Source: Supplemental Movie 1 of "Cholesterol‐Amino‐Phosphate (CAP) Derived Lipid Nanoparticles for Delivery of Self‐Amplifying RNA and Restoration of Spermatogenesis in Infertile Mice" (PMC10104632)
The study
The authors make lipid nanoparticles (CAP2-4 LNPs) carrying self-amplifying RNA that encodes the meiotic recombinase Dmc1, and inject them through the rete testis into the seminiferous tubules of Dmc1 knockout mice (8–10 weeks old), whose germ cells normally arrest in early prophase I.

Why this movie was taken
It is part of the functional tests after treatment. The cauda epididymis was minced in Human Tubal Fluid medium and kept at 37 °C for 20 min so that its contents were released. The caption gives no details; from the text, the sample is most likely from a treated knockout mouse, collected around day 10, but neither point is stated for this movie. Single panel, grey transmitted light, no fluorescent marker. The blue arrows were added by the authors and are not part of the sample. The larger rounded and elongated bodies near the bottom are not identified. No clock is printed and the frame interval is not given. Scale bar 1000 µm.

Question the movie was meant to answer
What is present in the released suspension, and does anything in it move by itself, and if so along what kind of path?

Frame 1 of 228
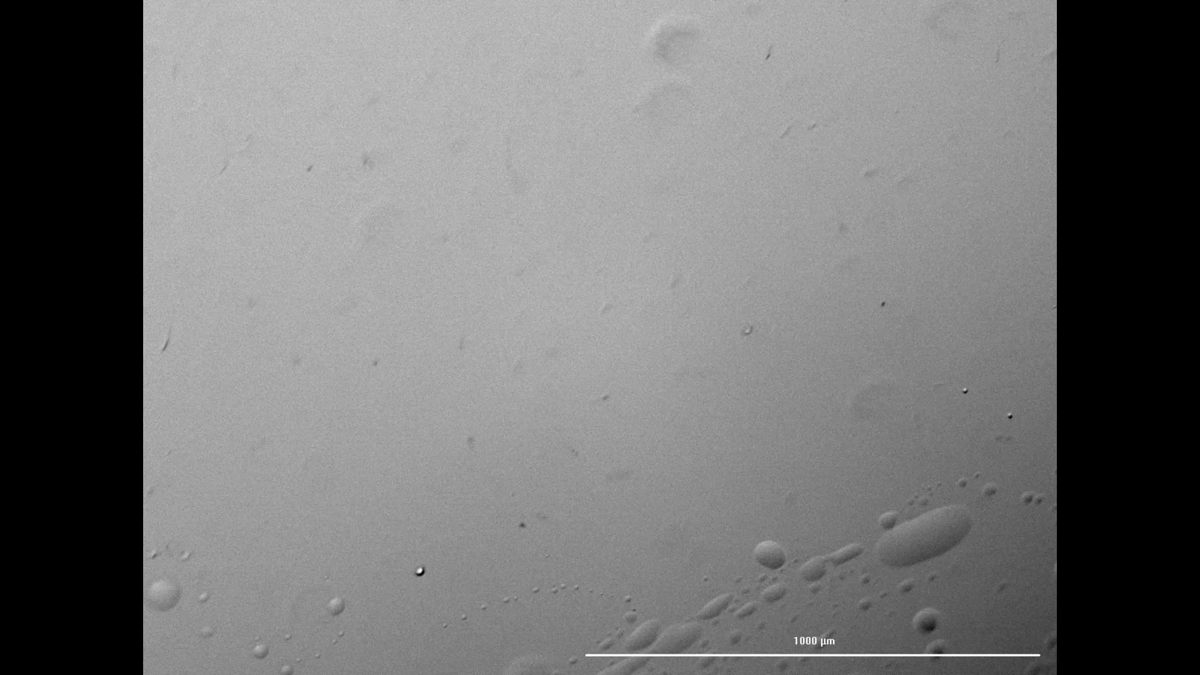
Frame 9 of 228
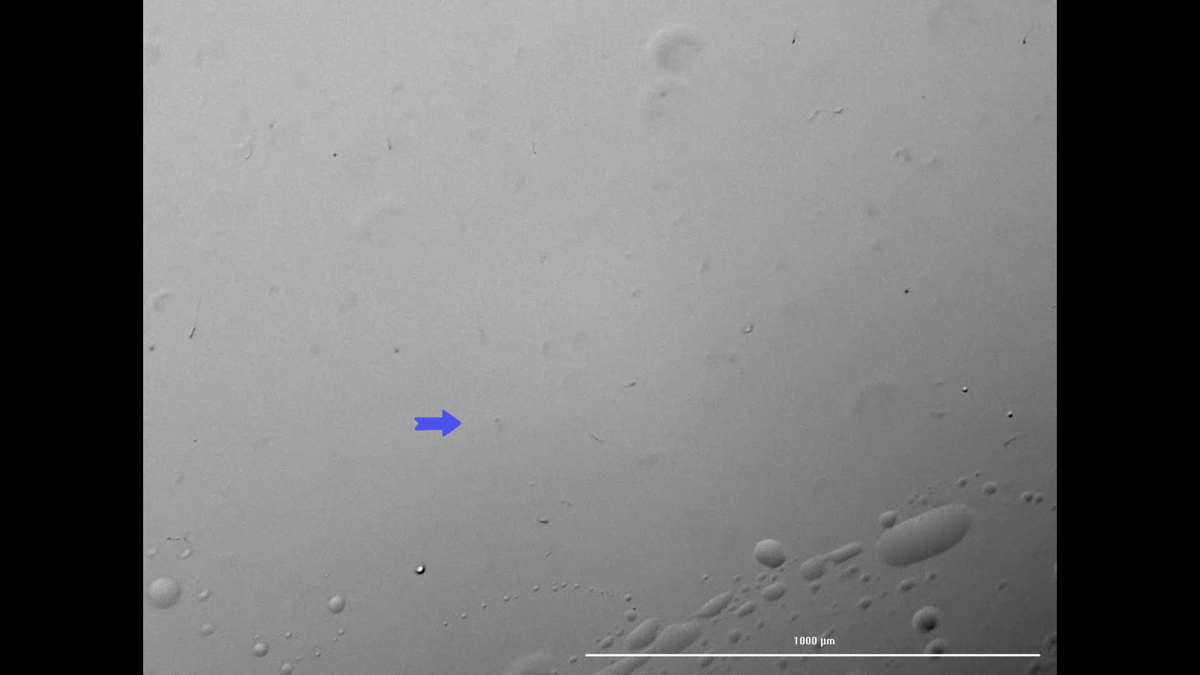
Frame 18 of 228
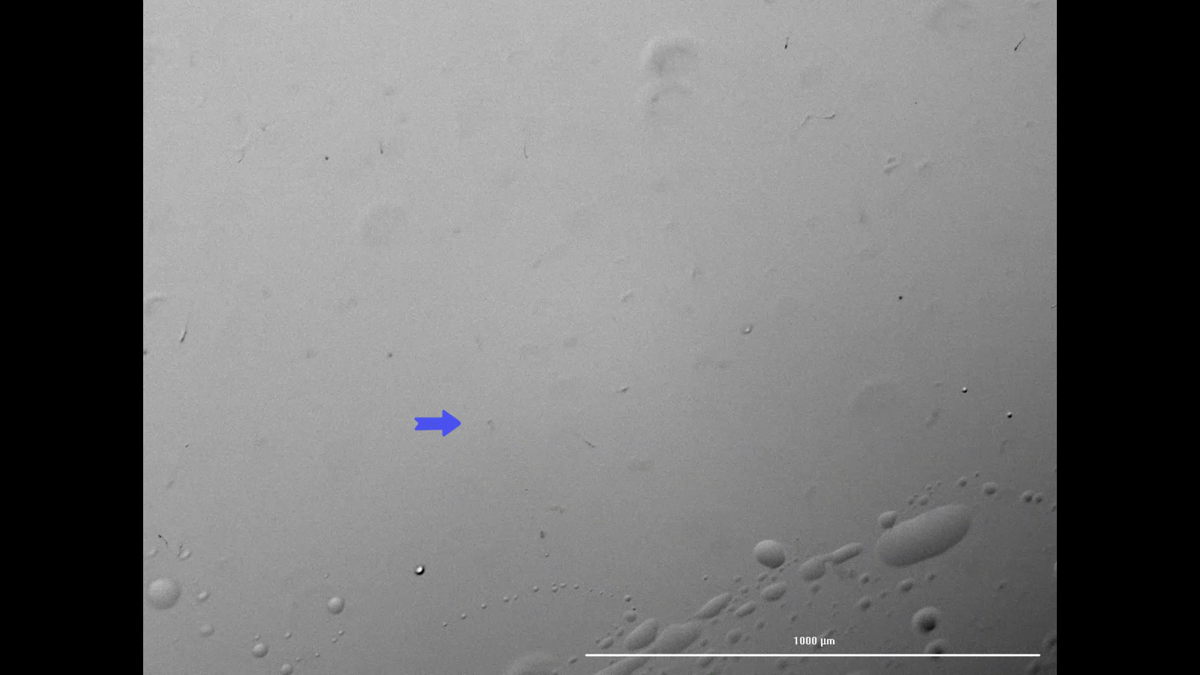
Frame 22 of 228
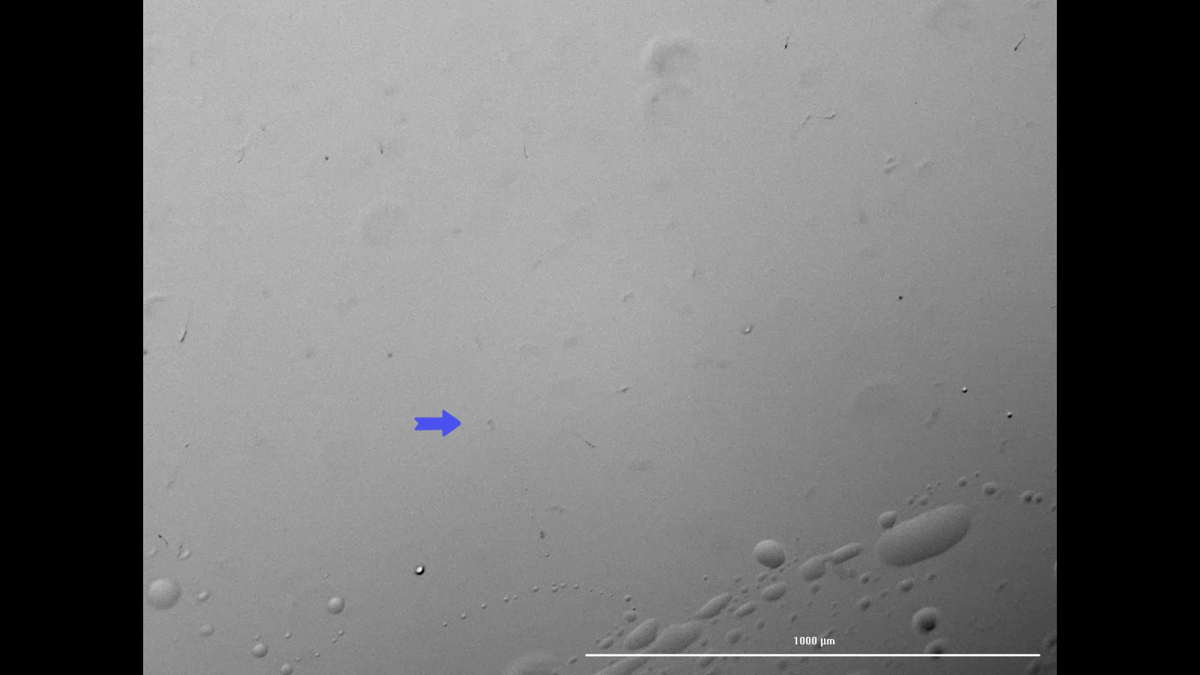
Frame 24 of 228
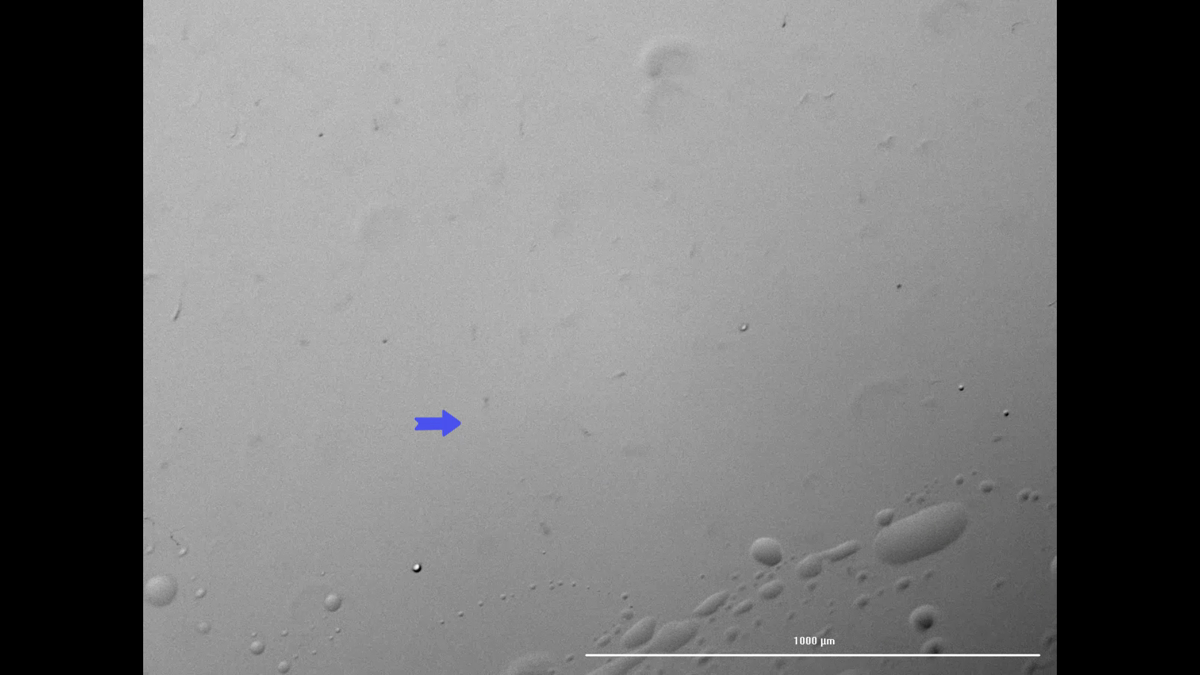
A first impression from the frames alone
Tailed, apparently motile cells would be earlier than expected if this is a day-10 treated knockout. Frames: several cells show a dense head and thin tail, and at least two very probably swim. Established knowledge: rescued prophase spermatocytes must still finish meiosis, then need about two weeks of spermiogenesis and about one week of epididymal transit; another group has argued that motile epididymal sperm within 10 days is not possible (PMC12557808). Inference: the sample is later than assumed, is not from a knockout, or developed or moved through the tract unusually fast. The movie states neither genotype nor day, so it cannot decide.

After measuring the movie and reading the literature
Swimming sperm appear too early after RNA treatment
Two arrowed sperm-like cells in the movie really swim, but if they came from arrested germ cells treated about ten days earlier they would be weeks ahead of normal sperm development, a problem another laboratory has already pointed out in print.

First, what could not be tested: no file here gives the day, the genotype of the animal or the ancestry of the swimming cells, and there is no control movie. The published correction could not be read.

The movie shows material released from a minced cauda epididymis, in about 30 distinct images. Most suspended bodies drift together and share the same jerks, while an object stuck to the dish stays put. Against that background both arrowed cells swim. After the common movement is removed, the first travels 292 um almost straight; the second follows a 521 um path and turns through a wide arc, ending 253 um away. They advance 10 and 13 um per image. None of 17 suspended bodies kept out of the correction exceeds 4.5. In Movie 2, where passive bodies drift the same way as the swimmers, both arrowed cells still advance 17 and 22 um per image after correction. The swimmers have a dark head and a short bending tail, but full length is not resolved, so calling them sperm is an inference. I did not count every motile cell. The first reader's observation holds and matches the paper's 'straight line or large circle'.

The difficulty is time. Germ cells of these knockouts stop in early prophase. The paper dates the sections and the ICSI sperm to day 10; the movies are undated. By established knowledge a rescued spermatocyte must finish meiosis, spend about two weeks as a spermatid and about a week in the epididymis. Both dated mRNA rescues that I opened are slower: Pdha2 sperm at three weeks, Msh5 epididymal sperm only at day 28 and not swimming forward. They concern other genes and ordinary mRNA, so they are a guide, not a replica.

The problem reaches beyond the movie. Treated testes show 'mature spermatids' and PNA-positive cells at about half the wild-type number, so misdating the movie alone would not remove it.

A later collection, or an animal or sample that was not fully null, fits better than very fast development, but nothing here separates the two and there is no direct evidence of any error. Against a leaky colony, untreated knockouts are shown without sperm.

The point is not new: PMC12557808 names this study and calls the 10-day result not physiologically possible. What I add is the measurement of four swimmers and the note about the sections. Genotyping single swimmers and dated EdU labelling would settle it.

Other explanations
(1) Collected later than day 10: about 0.40. For: movies undated. Against: sections and ICSI sperm are dated day 10. (2) Not fully null, mix-up or carry-over: about 0.45. For: would give mature sperm at any date. Against: PCR genotyping, negative untreated animals; no direct evidence, and I do not claim an error occurred. (3) Leaky spermatogenesis in the line: about 0.07. Against: untreated sections and smears negative. (4) Truly fast development and transit: about 0.03. For: stated day 10 plus negative untreated animals. Against: checks. (5) Swimmers are not sperm: about 0.05. Against: head, bending tail, wide-arc or straight swimming. Passive drift is excluded for the four arrowed cells by; a video artefact is unlikely because the bodies themselves change place and shape.

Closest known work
Nearest: PMC12557808 (opened). It names this Dmc1 study, says motile epididymal sperm within 10 d is not considered physiologically possible, and gives the same arithmetic and a Pdha2 time course. Left as new here: only the drift-corrected measurement of four swimmers and the remark that sections share the timing problem. PMC13088321 (opened): dated Msh5 rescue, epididymal sperm only at day 28; no objection to the Dmc1 timing in the passages read. PMC8549708 (abstract only): mouse caput sperm cannot move, cauda sperm can. PMC4969596 (abstract only): dmc1-mutant medaka make a few mostly malformed sperm, some of which swim; fish, untreated.

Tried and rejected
Passive flow for the arrowed cells: rejected (0 of 17 held-out bodies as fast). The first comparison used the same bodies for correction and reference; it was replaced by a check. Counting all motile cells: abandoned, because many automatic tracks are noise and the fast cell broke into fragments. Speed per second: not claimed. The Correction: unavailable (not returned by the search). Independent kinetics papers: searches 20, 28 and 32 gave none more direct, none opened.

